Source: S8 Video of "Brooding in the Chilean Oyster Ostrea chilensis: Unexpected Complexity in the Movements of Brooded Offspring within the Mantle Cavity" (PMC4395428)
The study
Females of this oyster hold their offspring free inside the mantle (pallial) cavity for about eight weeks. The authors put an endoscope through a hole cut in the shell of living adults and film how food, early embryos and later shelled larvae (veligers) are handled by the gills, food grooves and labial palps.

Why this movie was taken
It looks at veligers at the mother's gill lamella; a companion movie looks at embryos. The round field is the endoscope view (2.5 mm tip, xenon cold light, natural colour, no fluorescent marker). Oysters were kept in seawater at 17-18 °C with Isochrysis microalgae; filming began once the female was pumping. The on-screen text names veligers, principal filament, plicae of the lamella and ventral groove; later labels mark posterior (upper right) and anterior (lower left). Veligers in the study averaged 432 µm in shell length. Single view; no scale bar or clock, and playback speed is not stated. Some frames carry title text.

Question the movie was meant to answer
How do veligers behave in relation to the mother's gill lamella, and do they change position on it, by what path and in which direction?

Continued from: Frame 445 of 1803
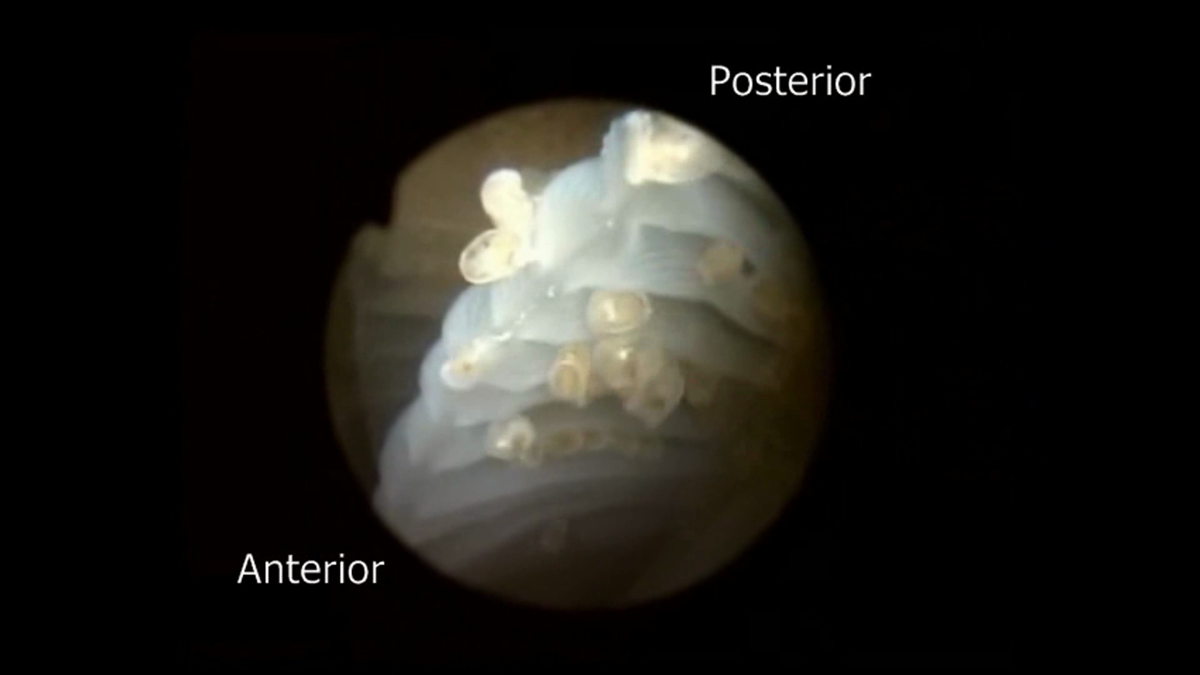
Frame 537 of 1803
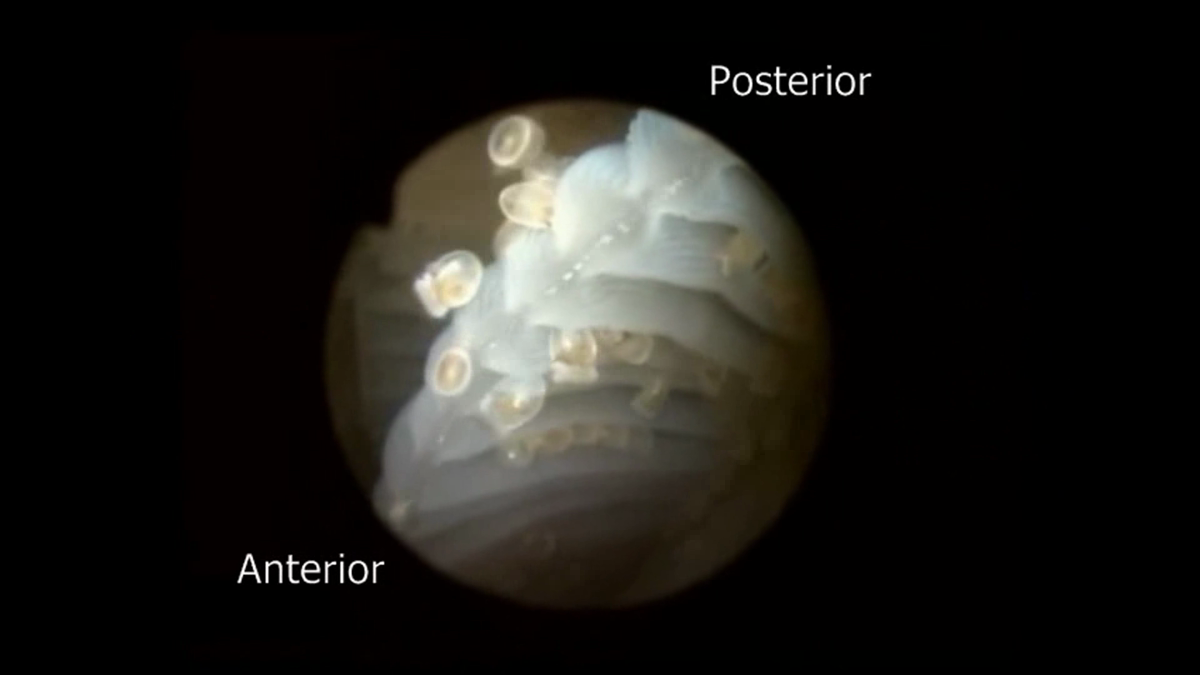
The gill now loosens part of the long-stalled marginal cluster, so that hold is temporary. After the larvae crowd together and rearrange, one breaks away and moves anteriorly along the free edge with a frilly, probably extended velum facing outward; at least one other remains behind. Another veliger then stands off the cluster in the pallial water. Velar beating may help free them, but jostling or the groove current could do the same.

Larvae on the lamella keep feeding the margin. One crosses the folds ventrally, then slows as it follows the edge anteriorly. Members of the pale crowd peel off too, with mixed fates: some go toward the anterior margin, while others lift off near the edge as a close group, swing out and move posteriorly, one staying visible past the cluster until it fades. A second pair at the anterior edge then moves posteriorly just outside it. The crowd is thus shared between the groove and the open pallial water. The larva at the end of the trough row moves on, yet the row stays, as do several veligers in the labelled trough.

A beaded strand, probably mucus-bound particles, now runs almost straight just inside the free edge, along the labelled ventral groove, and advances anteriorly. It probably marks a mucus cord in the groove.

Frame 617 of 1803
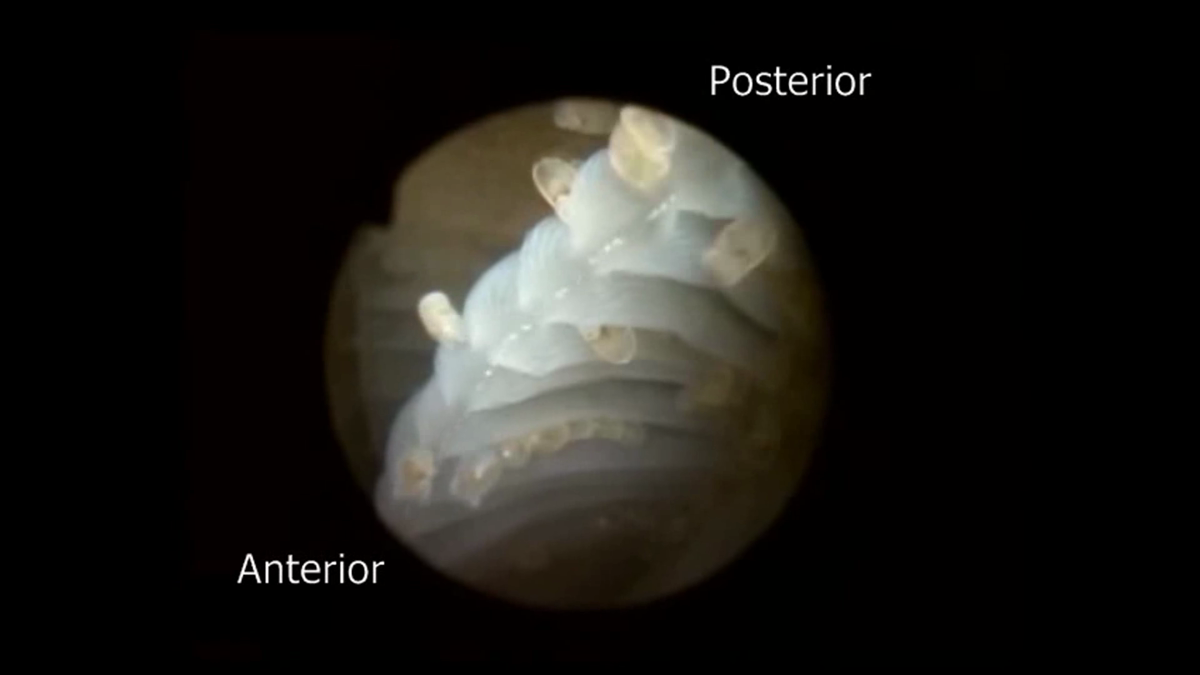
The cluster is breaking up by larvae leaving one at a time, in opposite directions. The veliger with the extended velum comes off the edge, drifts posteriorly and is lost behind a neighbour, whereas a formerly tucked-in member slides steadily anteriorly along the edge. Another remains with one end of its shell pressed between two plicae, which supports lodging.

The trough near the earlier label also largely clears. One larva moves ventrally from it, emerges at the free edge with a frilly, probably extended velum, comes off and travels posteriorly past the sliding larva until it fades beside the lodged one. One animal thus completes the trough-to-margin route and then goes against the groove, by swimming or in a maternal counter-current. One veliger stays behind in the trough, while another joins the ventral end of the stationary row and creeps a little farther.

The beaded strand now extends farther anteriorly in a line parallel to the margin, as expected of a mucus cord in the ventral groove, with the marginal veligers riding outside it. New larvae arrive posteriorly.

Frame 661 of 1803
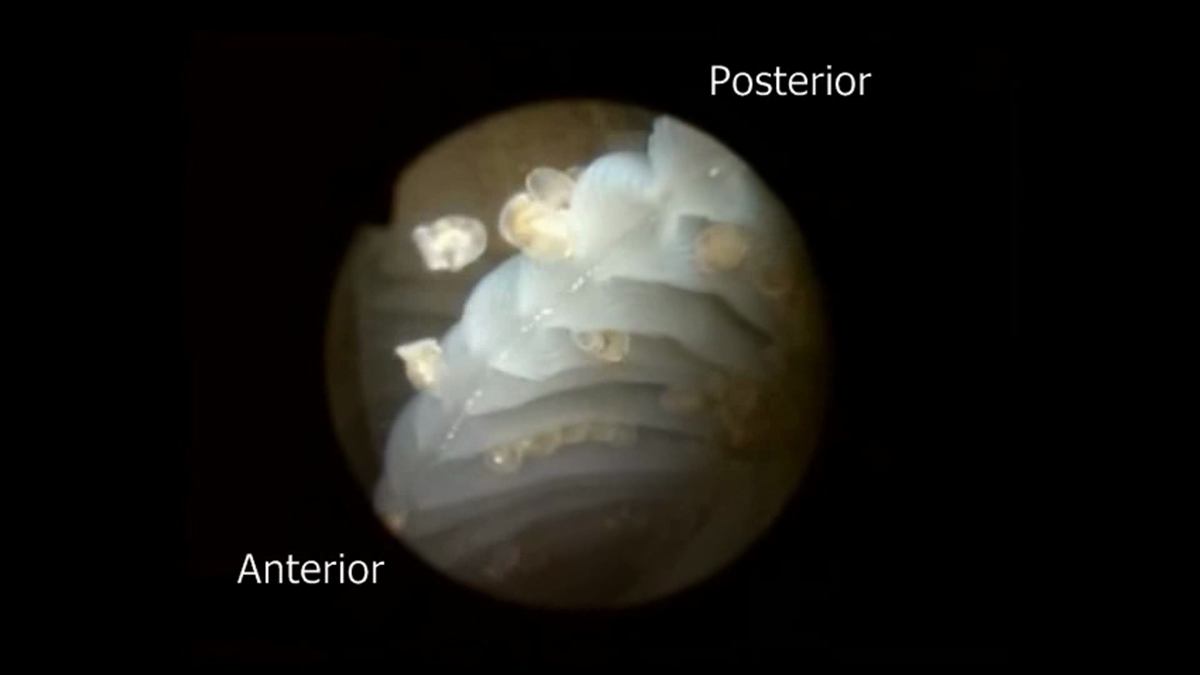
The gill brings larvae to the margin, but its groove cord does not capture them all. A veliger from the posterior lamella crosses several plicae ventrally and anteriorly. It passes over a larva that stays in its trough and crosses the line of the mucus cord, reaching the edge beside another veliger. It then quickly leaves into the pallial water, outward and posteriorly, with a frilly, probably extended velum. Velar swimming or a maternal counter-current could each drive a departure against the anterior transport; neither cilia nor water flow is resolved.

The cord meanwhile slides anteriorly as a unit, faster than the anterior marginal veliger creeps, supporting the view that such larvae ride outside it. The large posterior newcomer also follows the edge anteriorly, turning as it goes, and overtakes the lodged larva, which stays wedged.

The larva that joined the trough row drifts off anteriorly over the next folds, yet the row remains, so attachment at its end was brief.

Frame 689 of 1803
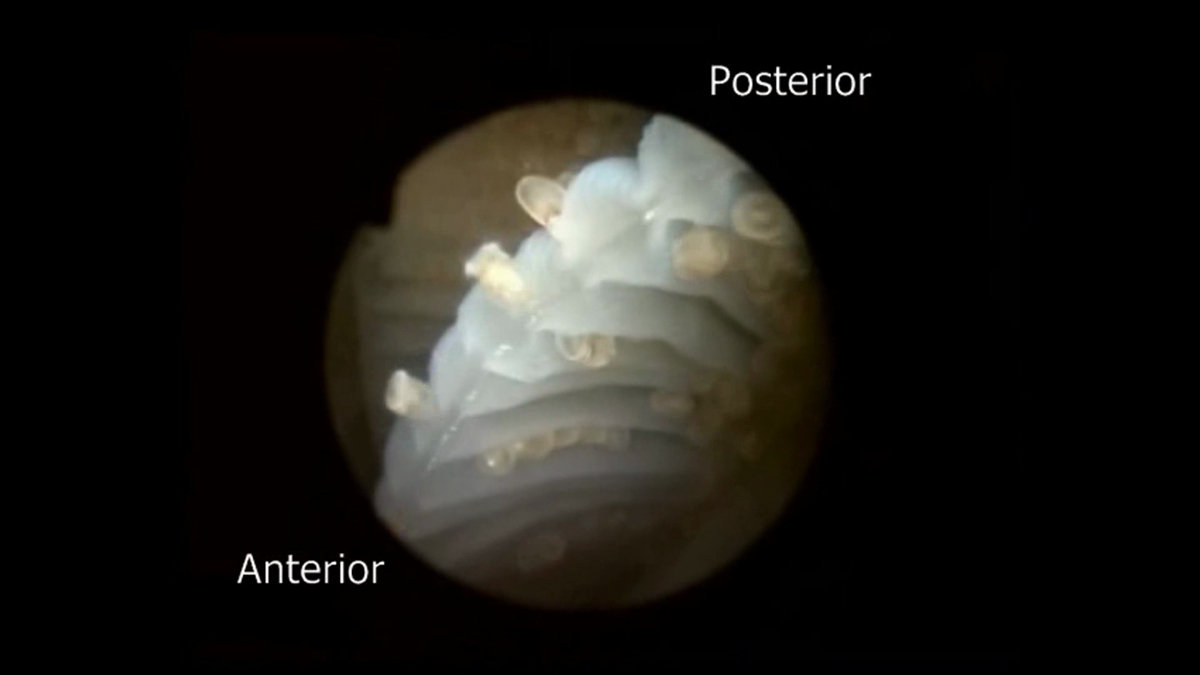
The gill now shows both fates of marginal veligers side by side. The larva free in the pallial water moves posteriorly, passes behind the marginal pair and disappears from view. This is opposite to the groove current and fits velar swimming, though an eddy could carry it too.

The large newcomer goes the other way: it slides anteriorly along the free edge, its frilly, probably extended velum facing outward. An open velum therefore does not by itself take a larva off the gill. It leaves behind the lodged veliger, still pressed between plicae at one end.

A bright particle posteriorly follows the line of the mucus cord anteriorly, strengthening the case that this line is the ventral groove. The large larva nearly keeps pace with it, but the more anterior marginal veliger advances more slowly while turning, its frill hidden and then visible again. Contact with the edge probably differs between them.

The trough larva and row stay put, while another veliger arrives posteriorly.

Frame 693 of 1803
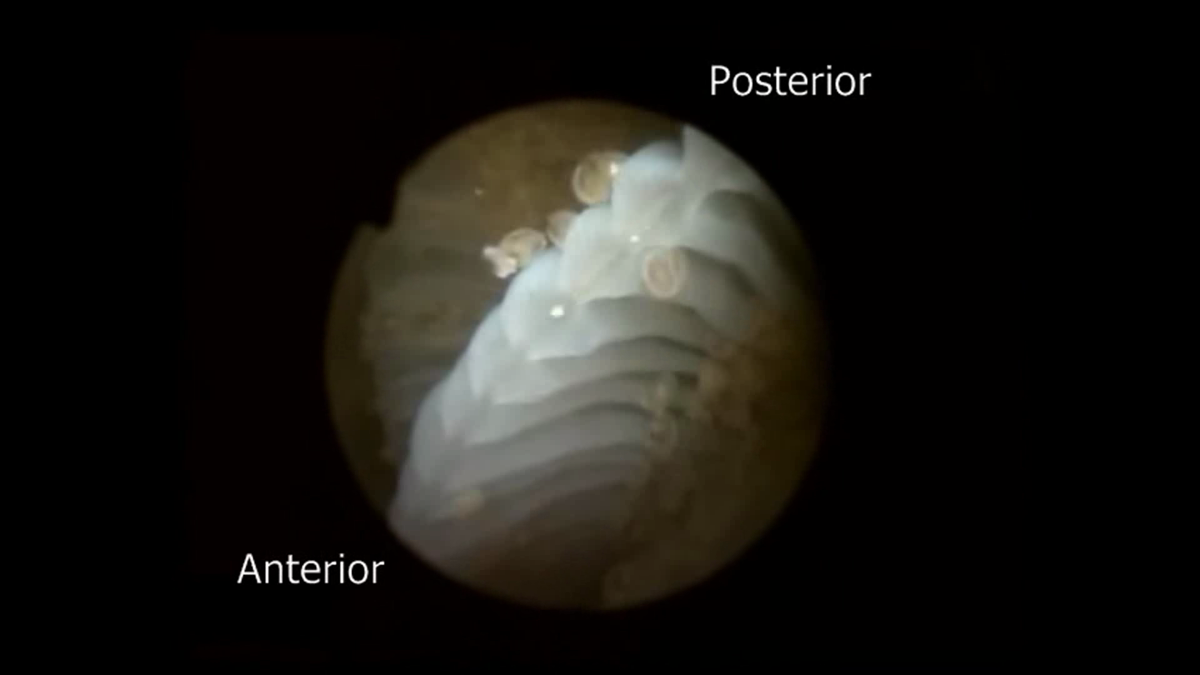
The gill probably has not changed this much: the plicae, mucus cord and nearly every larva differ at once, so this is most likely a cut to another moment or a slightly different view. Individual veligers cannot be followed across it, and the disappearance of the long-stationary trough row is not evidence that it finally moved.

The new view shows the same arrangement of larvae. Three veligers sit along the free ventral margin, and the most anterior holds out a frilly, probably extended velum while its shell stays against the edge; its neighbours show no obvious projection. Velar extension therefore again occurs in a larva still at the gill. Another veliger lies flat over the posterior plicae, and fainter ones occupy more dorsal troughs.

Two separate bright particles lie just inside the margin, roughly where the mucus cord ran before. They probably mark the ventral groove, now with discrete clumps rather than a continuous cord, but their movement is not yet shown.

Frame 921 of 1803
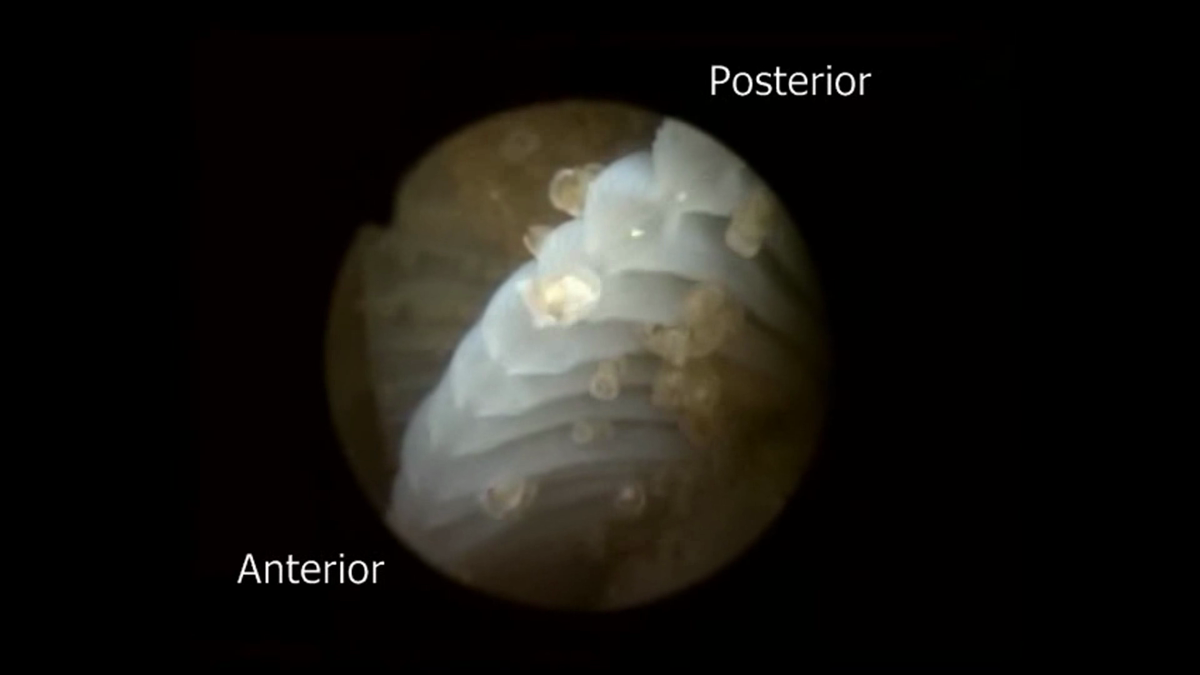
The ventral groove now carries large shelled veligers in line with food-like particles, without the mother visibly rejecting them. One veliger, probably the one lying over the posterior plicae, joins the groove line behind a bright particle. The two then run anteriorly at nearly the same pace, the veliger gaining slightly, and smaller particles follow the same path. This best fits a shared ciliary-mucus current; some veligers thus ride in the groove itself rather than outside it. After a lull, a second veliger appears posteriorly and quickly follows the same line, so loading is intermittent.

The anterior marginal larva with the extended velum goes the other way at the start: it slides posteriorly just outside the edge, passes behind its lodged neighbours and disappears. The two posterior marginal larvae stay at the free edge throughout, probably lodged between plicae just outside the current. The groove and the water beyond the edge therefore again move larvae in opposite directions.

On the lamella, one veliger creeps ventrally and anteriorly across the folds at roughly half the groove speed. More larvae crowd dorsally, so the lamella probably feeds a faster marginal route.

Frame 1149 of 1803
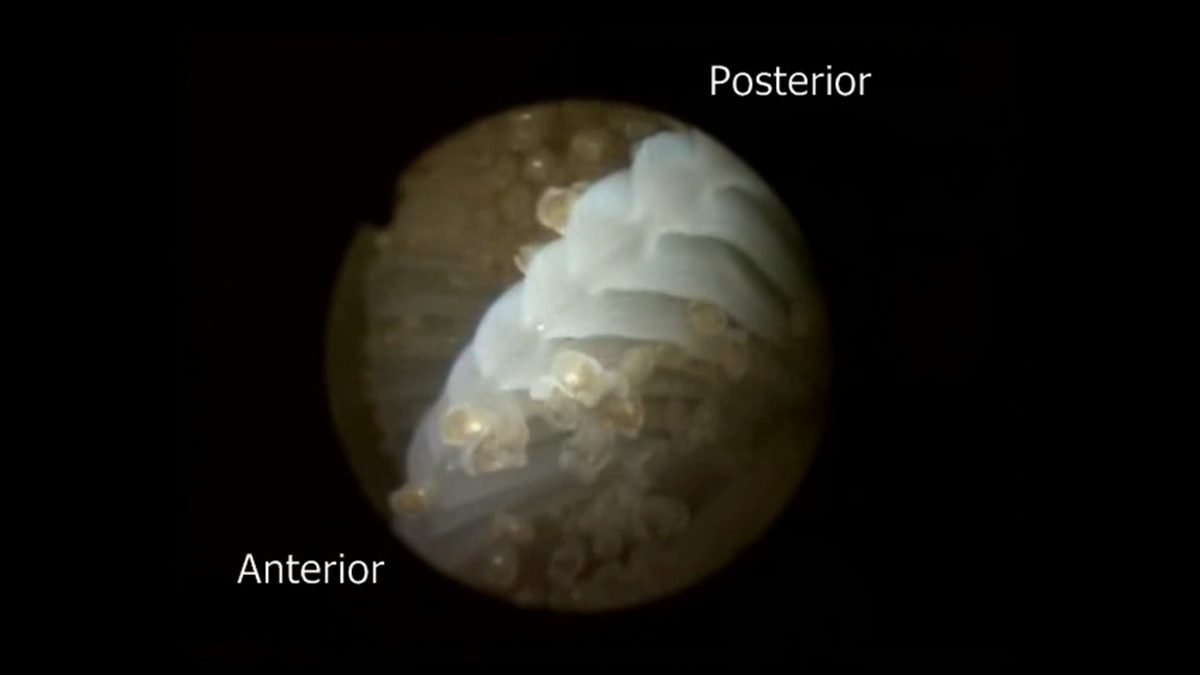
The lamella now releases its dorsal crowd of veligers toward the margin, supporting the earlier idea that it feeds the faster marginal route. First, larvae enter one after another from the posterior and run anteriorly along the free edge. A pair of bright particles follows the first with its spacing nearly unchanged, which again fits a shared ciliary-mucus current. The second and third larvae follow, the second with a frilly, probably extended velum, and then no more arrive posteriorly.

Outside the edge, movement goes both ways. A frilly larva emerges from behind the margin and, clear of the gill, drifts slowly anteriorly out of view, so being loose in the water does not always mean going posteriorly. Later a small larva slips posteriorly along the edge and disappears.

Meanwhile the dorsal crowd spreads ventrally and anteriorly across the folds. Its leading larvae reach the anterior margin, bunched in twos and threes; crowding or shared mucus probably holds them together. A lone veliger on the plicae moves more slowly than the groove particles, as expected if carriage over the lamella is slower.

Two posterior marginal veligers stay put throughout, probably still lodged. Many rounded bodies, probably out-of-focus veligers, now fill the adjacent pallial water, so the groove carries only part of the brood.

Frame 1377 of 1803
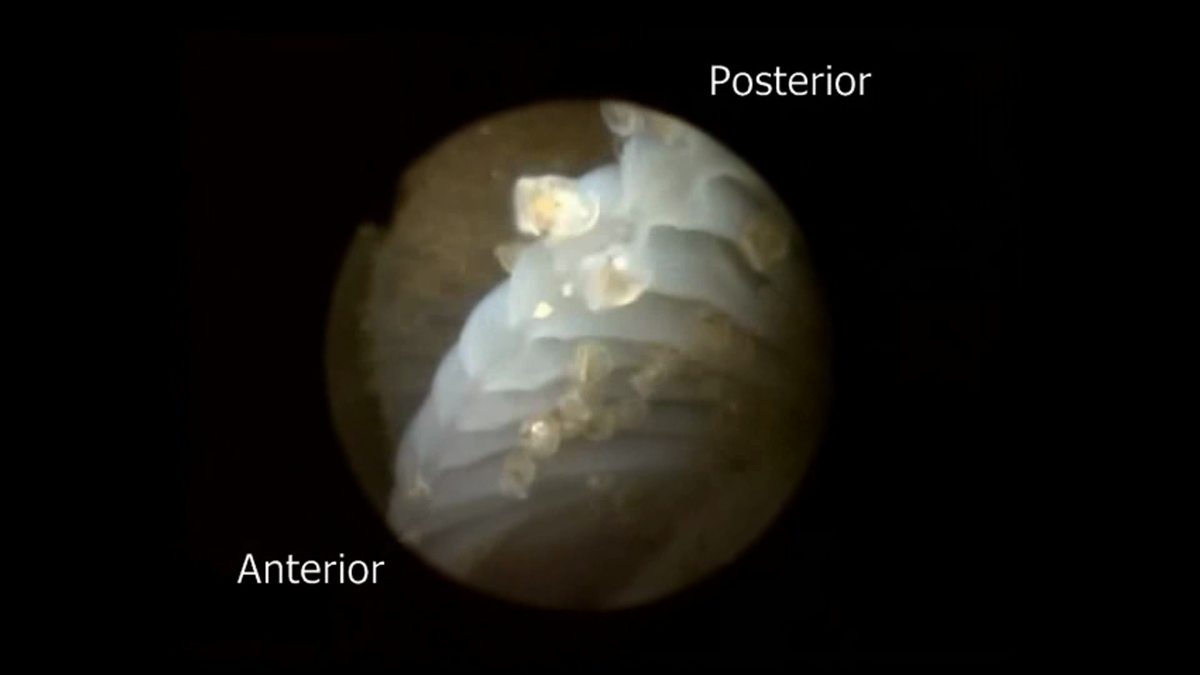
The gill clears most of the dorsal crowd of veligers anteriorly, then takes on a new load from the posterior. The bunched larvae advance along the anterior plicae and leave past the margin in succession. Smaller groups replace them and form a short chain that hardly moves by the end, so crowding, shared mucus or weak contact with the cilia may be slowing it. A lone veliger on the fold beside them does not join the chain: it goes ventrally to the free edge, comes off with a frilly, probably extended velum and travels posteriorly through the pallial water.

After a lull, two bright particles enter the groove line and run anteriorly, their spacing nearly unchanged. A large veliger follows and gains on them, but then turns out of the groove line to the posterior margin, while a second large larva moves in behind the particles. The groove current can thus carry a larva with food-like material without holding on to it.

The many bodies in the pallial water fade from view early on, so that crowd was transient; whether currents or swimming removed it is unclear. Two marginal veligers stay lodged; at the end the first follower covers the larger one.

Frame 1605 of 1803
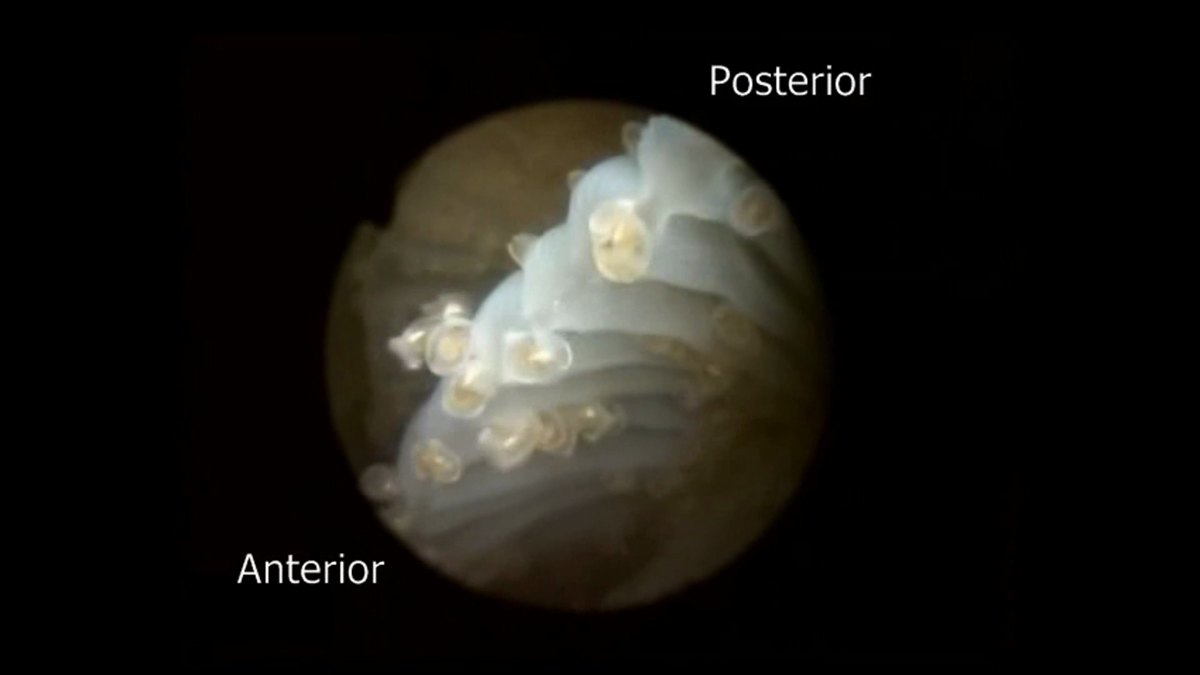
The gill now carries its heaviest groove traffic so far, yet keeps losing larvae to the pallial water. Veligers arrive posteriorly one after another, join the groove line and run anteriorly in a spaced procession, which fits a continuous ciliary-mucus current. The two bright particles also move on, but both large larvae that had followed them swing to the margin and leave posteriorly, so shared carriage can break.

More departures follow the same direction. A member of the procession comes off with a frilly, probably extended velum and moves posteriorly. A larva high above the anterior plicae crosses the margin near the lens and then follows the same outer path. The larger of the two lodged larvae also turns, comes free and slips away posteriorly, so even long lodging is reversible; the smaller one stays.

Late in the interval, frilly larvae gather just outside the free edge beside the train and move slowly anteriorly, about as far as a neighbouring groove larva, while another from the anterior edge passes them going posteriorly. An open velum therefore does not set the direction; distance from the edge may matter.

The short chain in the trough stays almost still as the margin streams past, so slow release from the lamella persists.

